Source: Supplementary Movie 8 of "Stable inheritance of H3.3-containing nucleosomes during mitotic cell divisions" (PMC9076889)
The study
The authors label existing (parental) histones H3.1 or H3.3 in living mouse embryonic stem cells, follow the label in individual cells over a cell cycle, and test which histone chaperones and replication proteins affect what happens to it.

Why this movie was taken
It belongs to a set comparing wild-type, Hira-knockout and Daxx-knockout cells; this one is Hira knockout. Hira is a chaperone that deposits newly made H3.3. H3.3 carries a SNAP tag at its endogenous H3f3b gene. Cells were labelled with the fluorescent SNAP substrate TMR for 30 min, washed, and cultured at least 4 h before filming, so red reports H3.3 that was already present at labelling; H3.3 made after the wash is not labelled. Single panel, one colour, spinning-disk confocal; each frame is a maximum projection of a z-series (3 µm steps over 21 µm). Frames were acquired every 20 min for up to 16 h; this file has 37 frames, with no printed clock. Scale bar 10 µm.

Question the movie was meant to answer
Without Hira, what happens to the amount and distribution of old H3.3 in a cell over time?

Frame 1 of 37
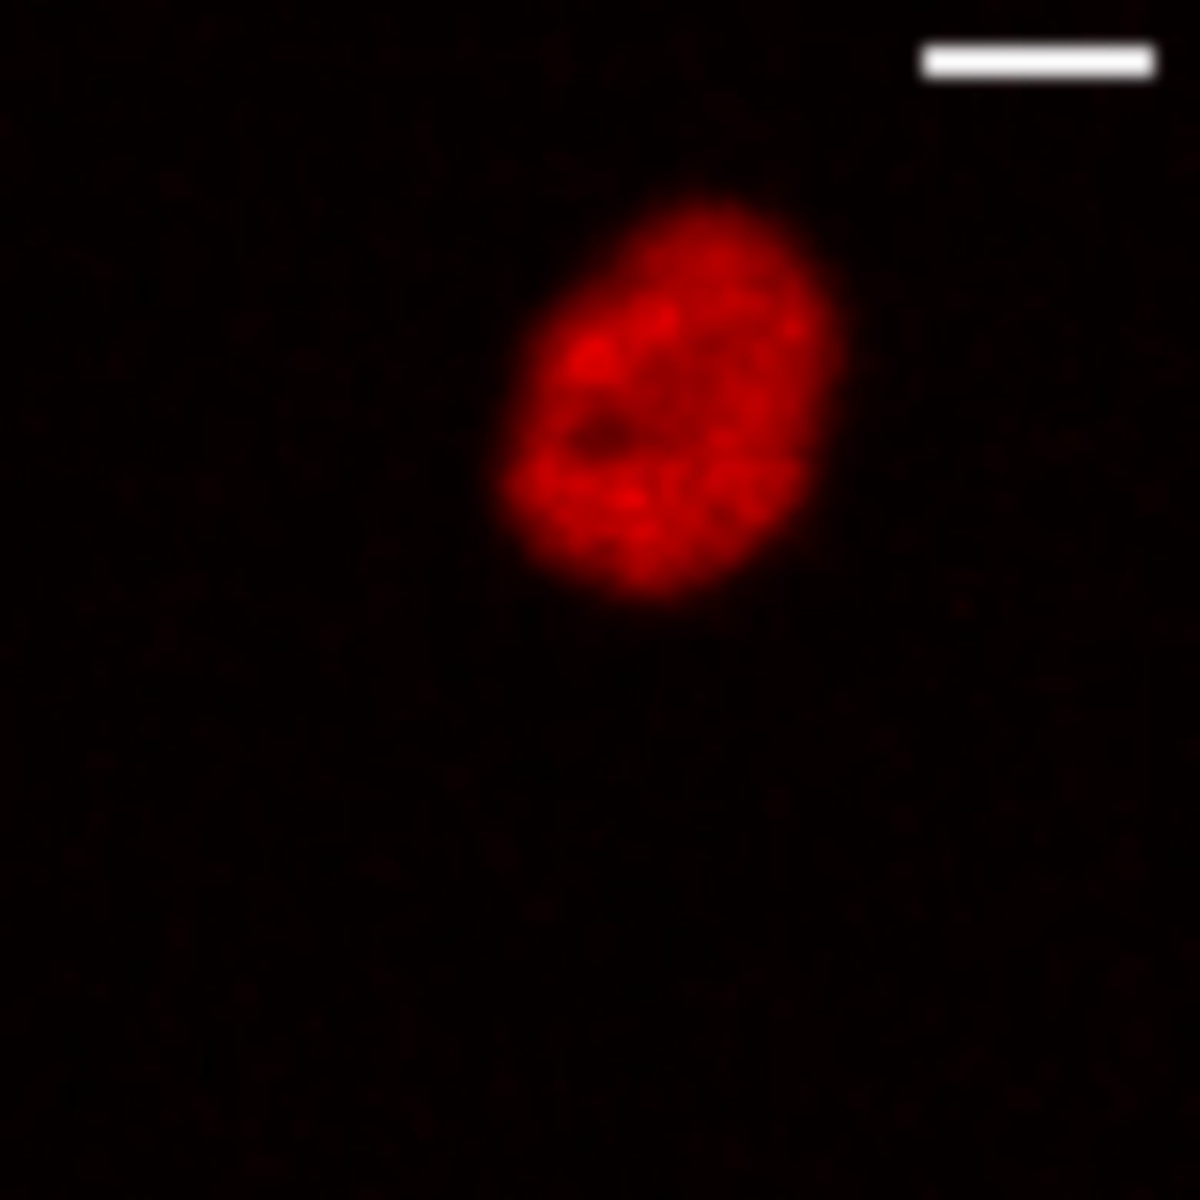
The nucleus of a single Hira-knockout embryonic stem cell is in interphase, its DNA wrapped around nucleosomes that still carry old H3.3. TMR is bound covalently to the SNAP tag, so its signal follows only H3.3 molecules made before the wash, while newer H3.3 stays dark. In other work, HIRA places H3.3 mainly at active genes and regulatory elements, and DAXX with ATRX at telomeres, pericentromeres and other heterochromatin; with ASF1, HIRA also recycles old H3.3 during transcription (PMC10907377). A labelled nucleus shows that H3.3 still enters chromatin without Hira, probably through Daxx or other chaperones, though the display scale cannot say how much.

Old H3.3 fills an oval nucleus about 14 by 17 µm, with no condensed chromosomes and almost no signal outside it, as expected if most of it is held in chromatin. It is spread unevenly: a few denser patches may be compact chromatin such as chromocentres, and the dark pocket is probably a nucleolus, where chromatin is sparse. The cell-cycle stage within interphase can't be told from this frame.

The test is whether this fixed pool holds, or drains as transcription and replication strip nucleosomes and old histones must be recycled. Division should roughly halve it per daughter, so loss has to be judged against that, and against bleaching.

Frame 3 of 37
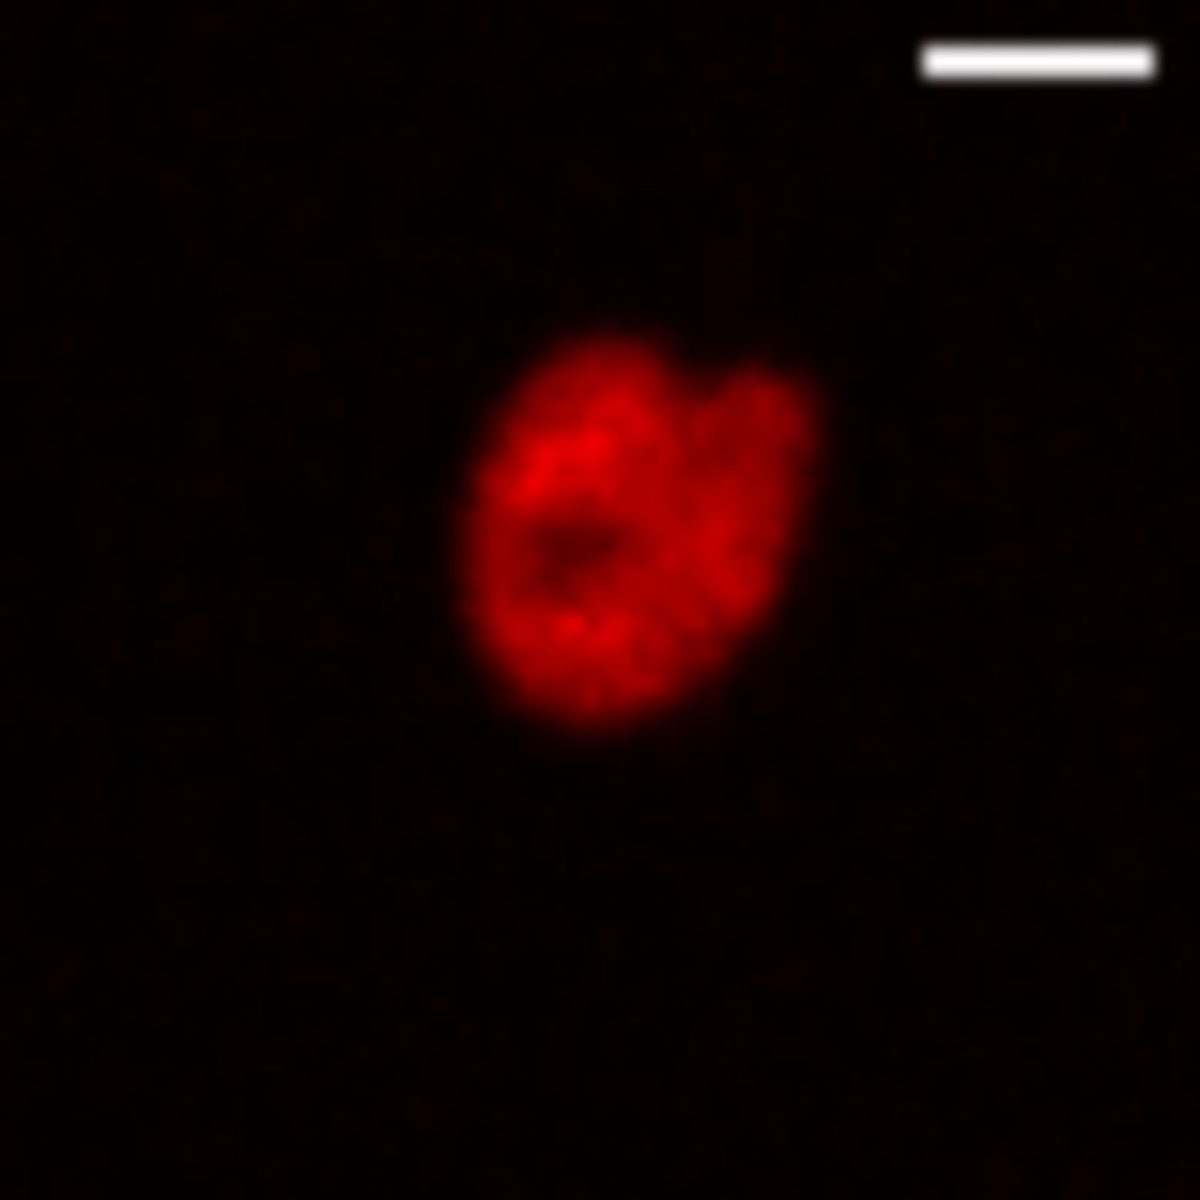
The nucleus is still in interphase, and it is changing shape while its chromatin keeps the old H3.3. Over about 40 minutes one end flattens into a shoulder, then folds into a cleft that sets off a small lobe. This isn't division: the chromatin has not condensed, and the nucleolus-like pocket persists and looks somewhat larger, perhaps because the nucleus has turned or a nucleolus has remodelled. Embryonic stem cells have little lamin A/C, which makes their nuclei soft, so microtubules around the centrosome, actin or a neighbouring cell could be pushing the envelope inward; none of these is labelled here. The nucleus also shifts by roughly 6 µm, but with no reference cell this could be cell movement, colony movement or stage drift.

TMR-labelled H3.3 follows the new contour, including the lobe, with no visible spill into the cytoplasm and no clear dimming. Without Hira, then, the old pool shows no rapid loss on this timescale, though slow turnover would not yet be detectable.

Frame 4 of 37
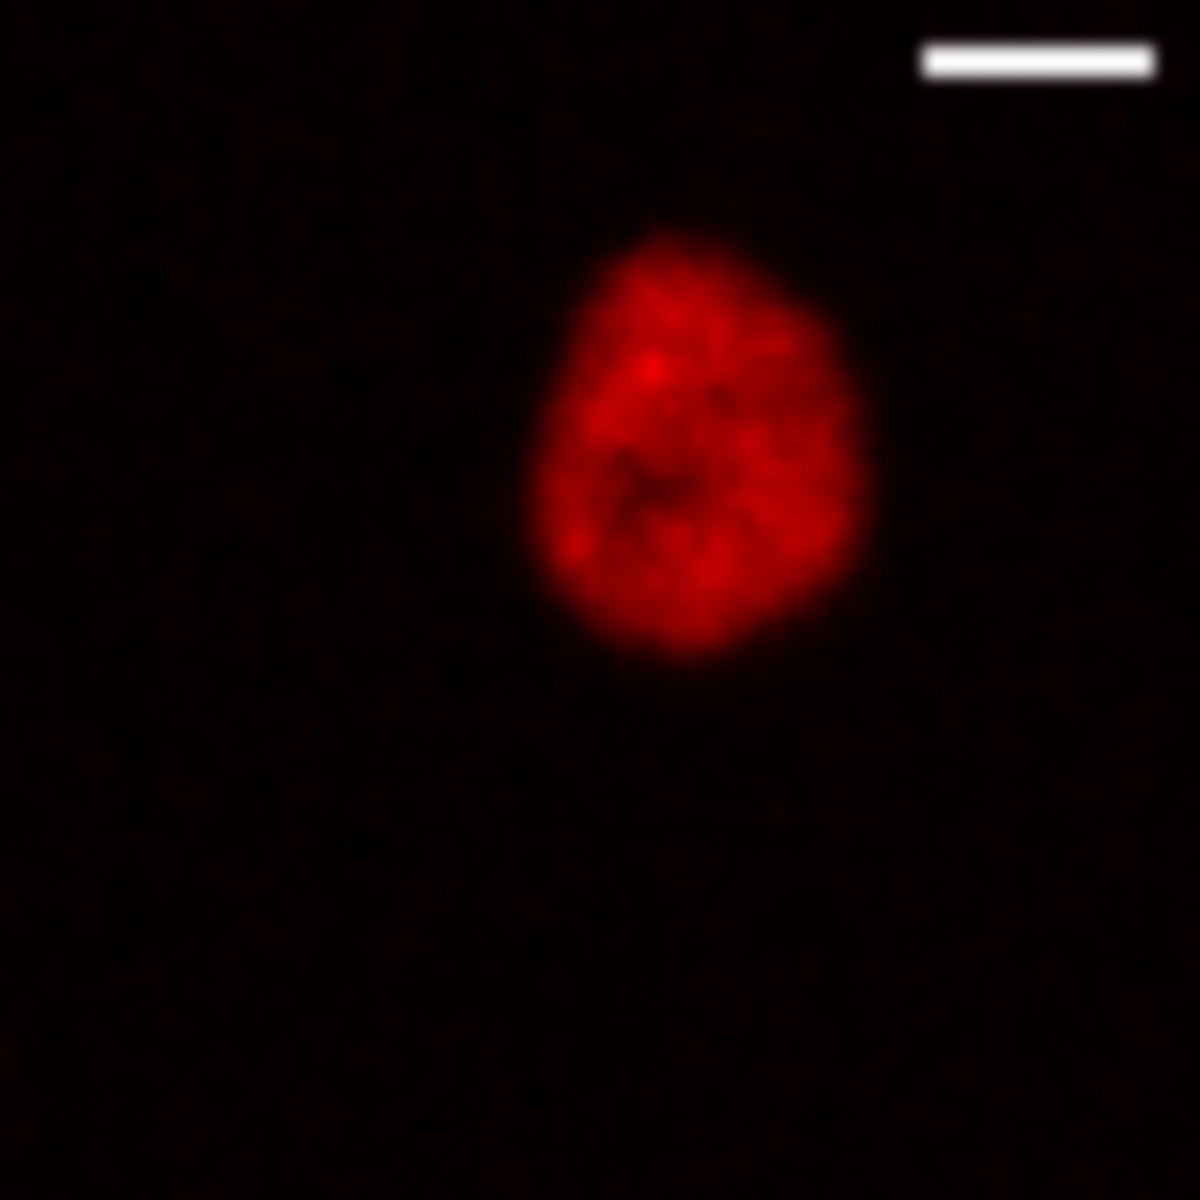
The nucleus has rounded out again: within 20 minutes the cleft and its lobe have gone, leaving a smooth, egg-shaped outline about 14 by 18 µm. So the indentation was a passing deformation, which fits a soft, lamin A/C-poor envelope springing back once a local push eased. A turn of the nucleus could also have hidden the fold. The nucleus has moved about 4 µm more, and the cell is still in interphase.

Old H3.3 still fills the whole nucleus and stays out of the cytoplasm. It looks more even, with the broad dense patches reduced to small foci and the nucleolus-like pocket smaller and more irregular. Rotation or flattening probably explains this better than histones moving between sites. The brightest areas are slightly dimmer, but a maximum projection keeps only the strongest plane, so a change in shape can lower them without any loss of H3.3. There is still no clear drain of the old pool without Hira.

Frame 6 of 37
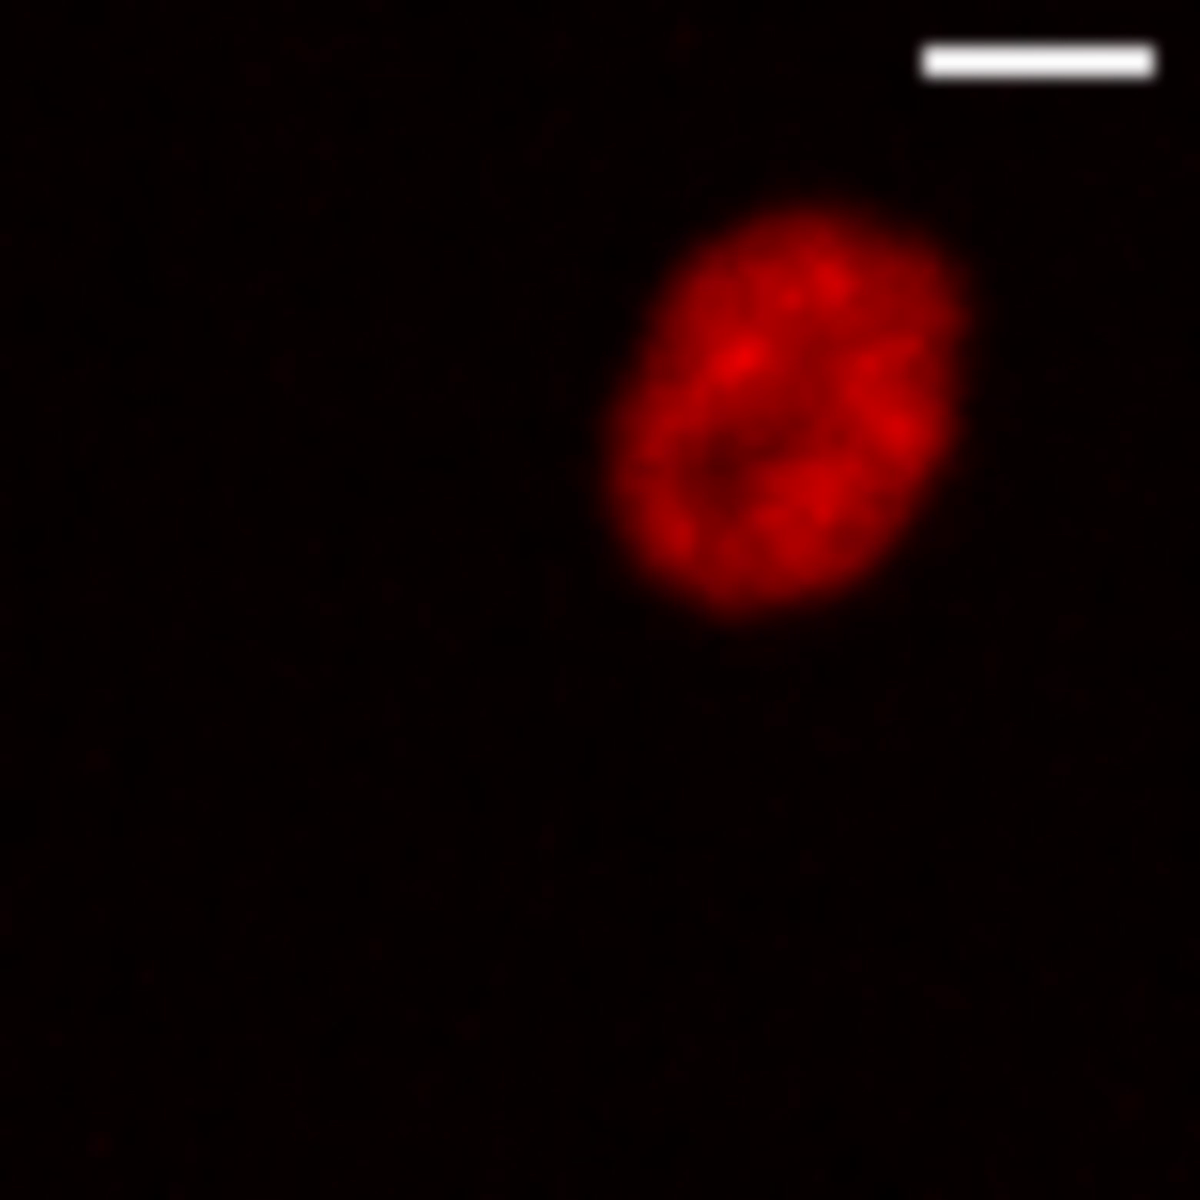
The nucleus stays in interphase and keeps its internal layout while its soft envelope changes shape again. Over these 40 minutes it rounds up, then stretches along a tilted axis and shifts about 4 µm, mostly in the last 20 minutes. The nucleolus-like pocket, the bright focus beside it and a small focus near the nuclear edge keep nearly the same arrangement and orientation, so this is mainly deformation rather than a large turn. That fits chromatin acting as a connected gel, with dense domains and nucleoli holding their neighbourhoods as the outline yields to outside forces.

Old H3.3 again looks patchier, with denser areas around the pocket. This weakens any idea that the evenness in the earlier frame meant the label had dispersed; flattening or a shift through the widely spaced focal planes probably explains the change better than histone exchange. H3.3 remains nuclear with no clear loss, so about 100 minutes without Hira have not visibly depleted the old pool.

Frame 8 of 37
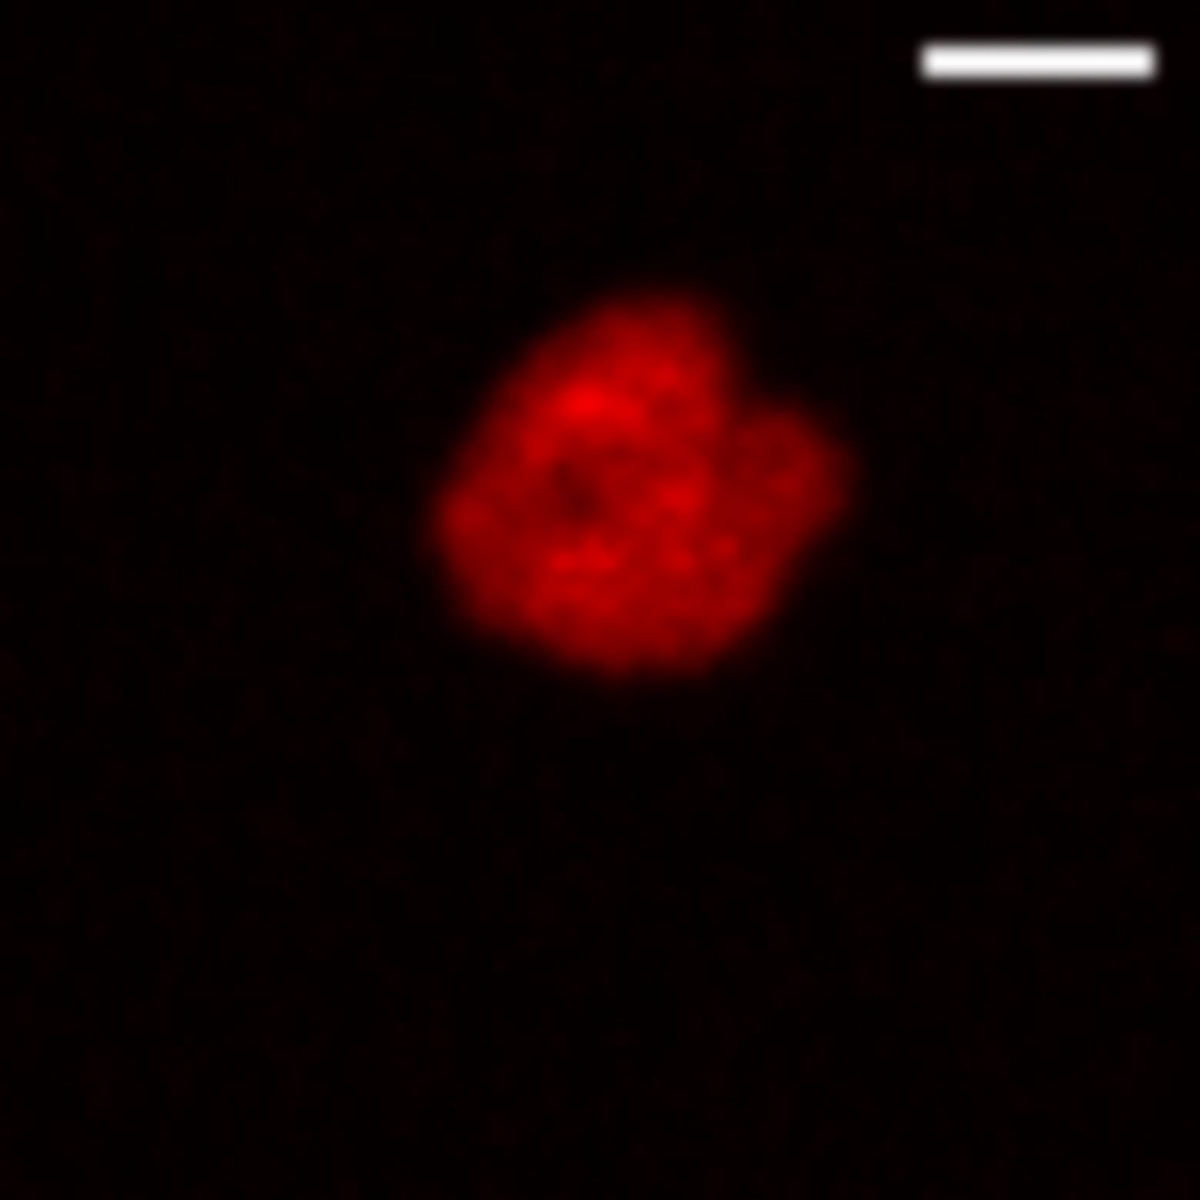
The soft nucleus folds inward again, still in interphase. In the first 20 minutes it keeps a nearly smooth outline but draws out one blunt corner. In the next 20 a cleft about 1.5 µm deep and some 4–5 µm across at its mouth cuts in beside that corner and sets off a lobe. The nucleolus-like pocket and the dense patch next to it keep their relative positions, so the nucleus is being deformed rather than simply turned to reveal an old fold. A second cleft suggests that forces on this nucleus come and go. The cleft lies on the trailing side as the nucleus shifts about 7 µm, mostly in the last 20 minutes, so a pull from the cytoskeleton or a neighbour's push is possible, though neither is labelled.

Old H3.3 fills the lobe too, more dimly, probably because the lobe is thinner. The dense patch beside the pocket stays bright and none of the label spills out, so about 140 minutes without Hira still show no clear drain.

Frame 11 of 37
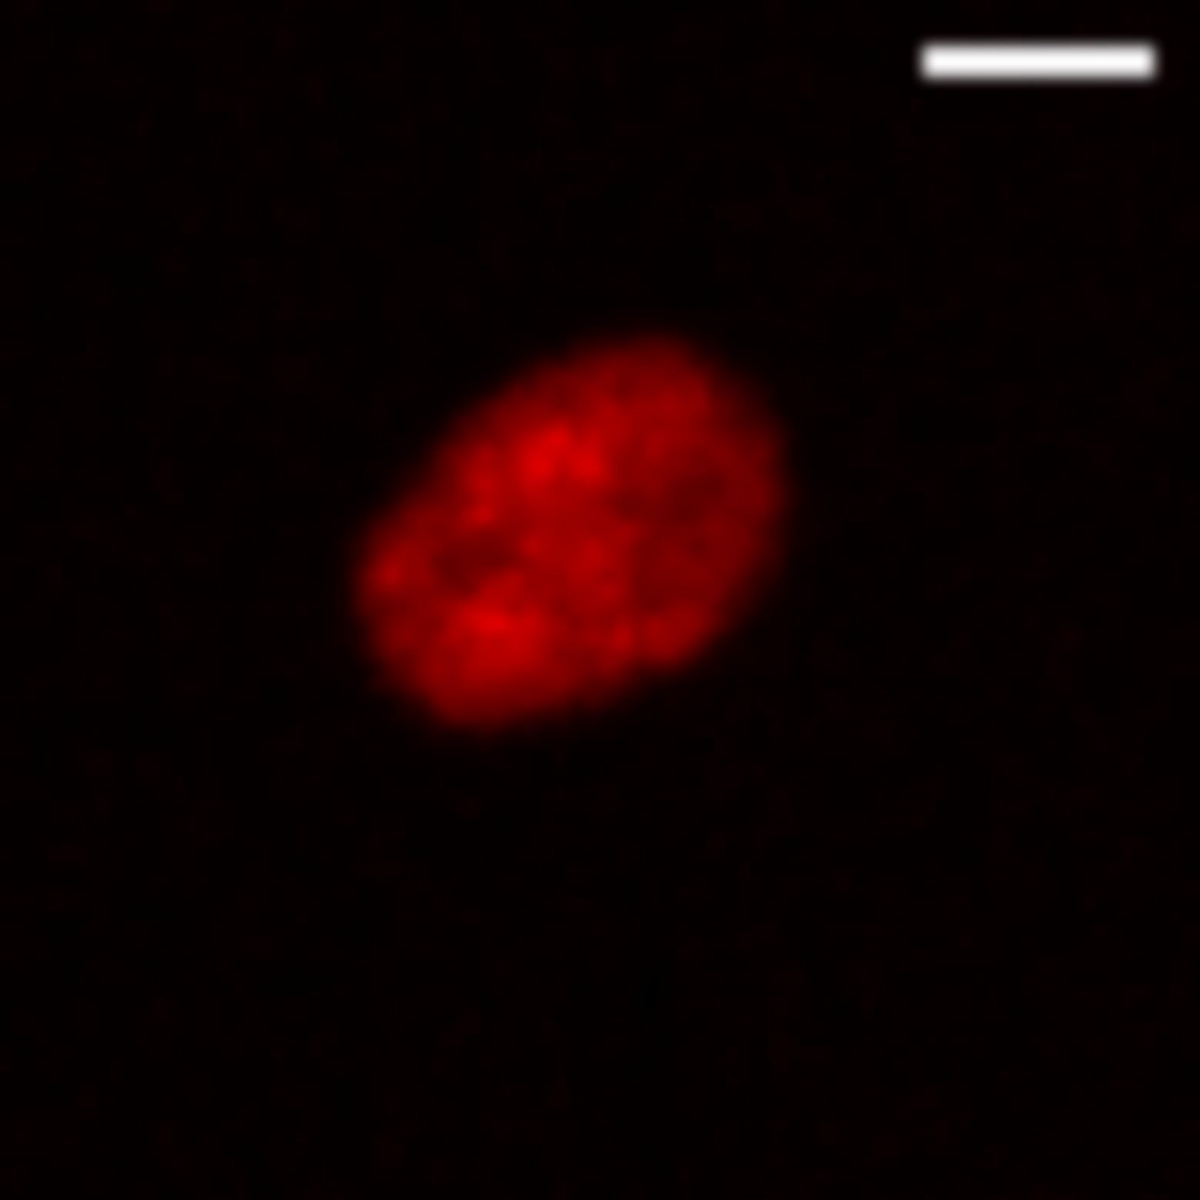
The soft nucleus recovers again: within 20 minutes the cleft and its lobe are gone, and over the next 40 the nucleus stretches to about 14 by 20 µm, with only a shallow dent along one long side. This second recovery supports passing forces on a compliant envelope rather than a lasting structural change. The nucleus also shifts about 4 µm, nearly all in the last 20 minutes. With no condensed chromosomes, it is still in interphase.

Chromatin keeps its layout through this. The nucleolus-like pocket stays near one end, with H3.3-rich patches on either side of it. In mouse cells pericentric heterochromatin often gathers around nucleoli, so these may be chromocentres, though no DNA marker confirms it. A broader dim zone now marks the other end, where the lobe had been; it could be a second nucleolus or simply a thinner part of the nucleus.

Old H3.3 stays nuclear, with at most slight dimming that bleaching or stretching could explain. About 200 minutes without Hira have caused no obvious collapse of this pool.

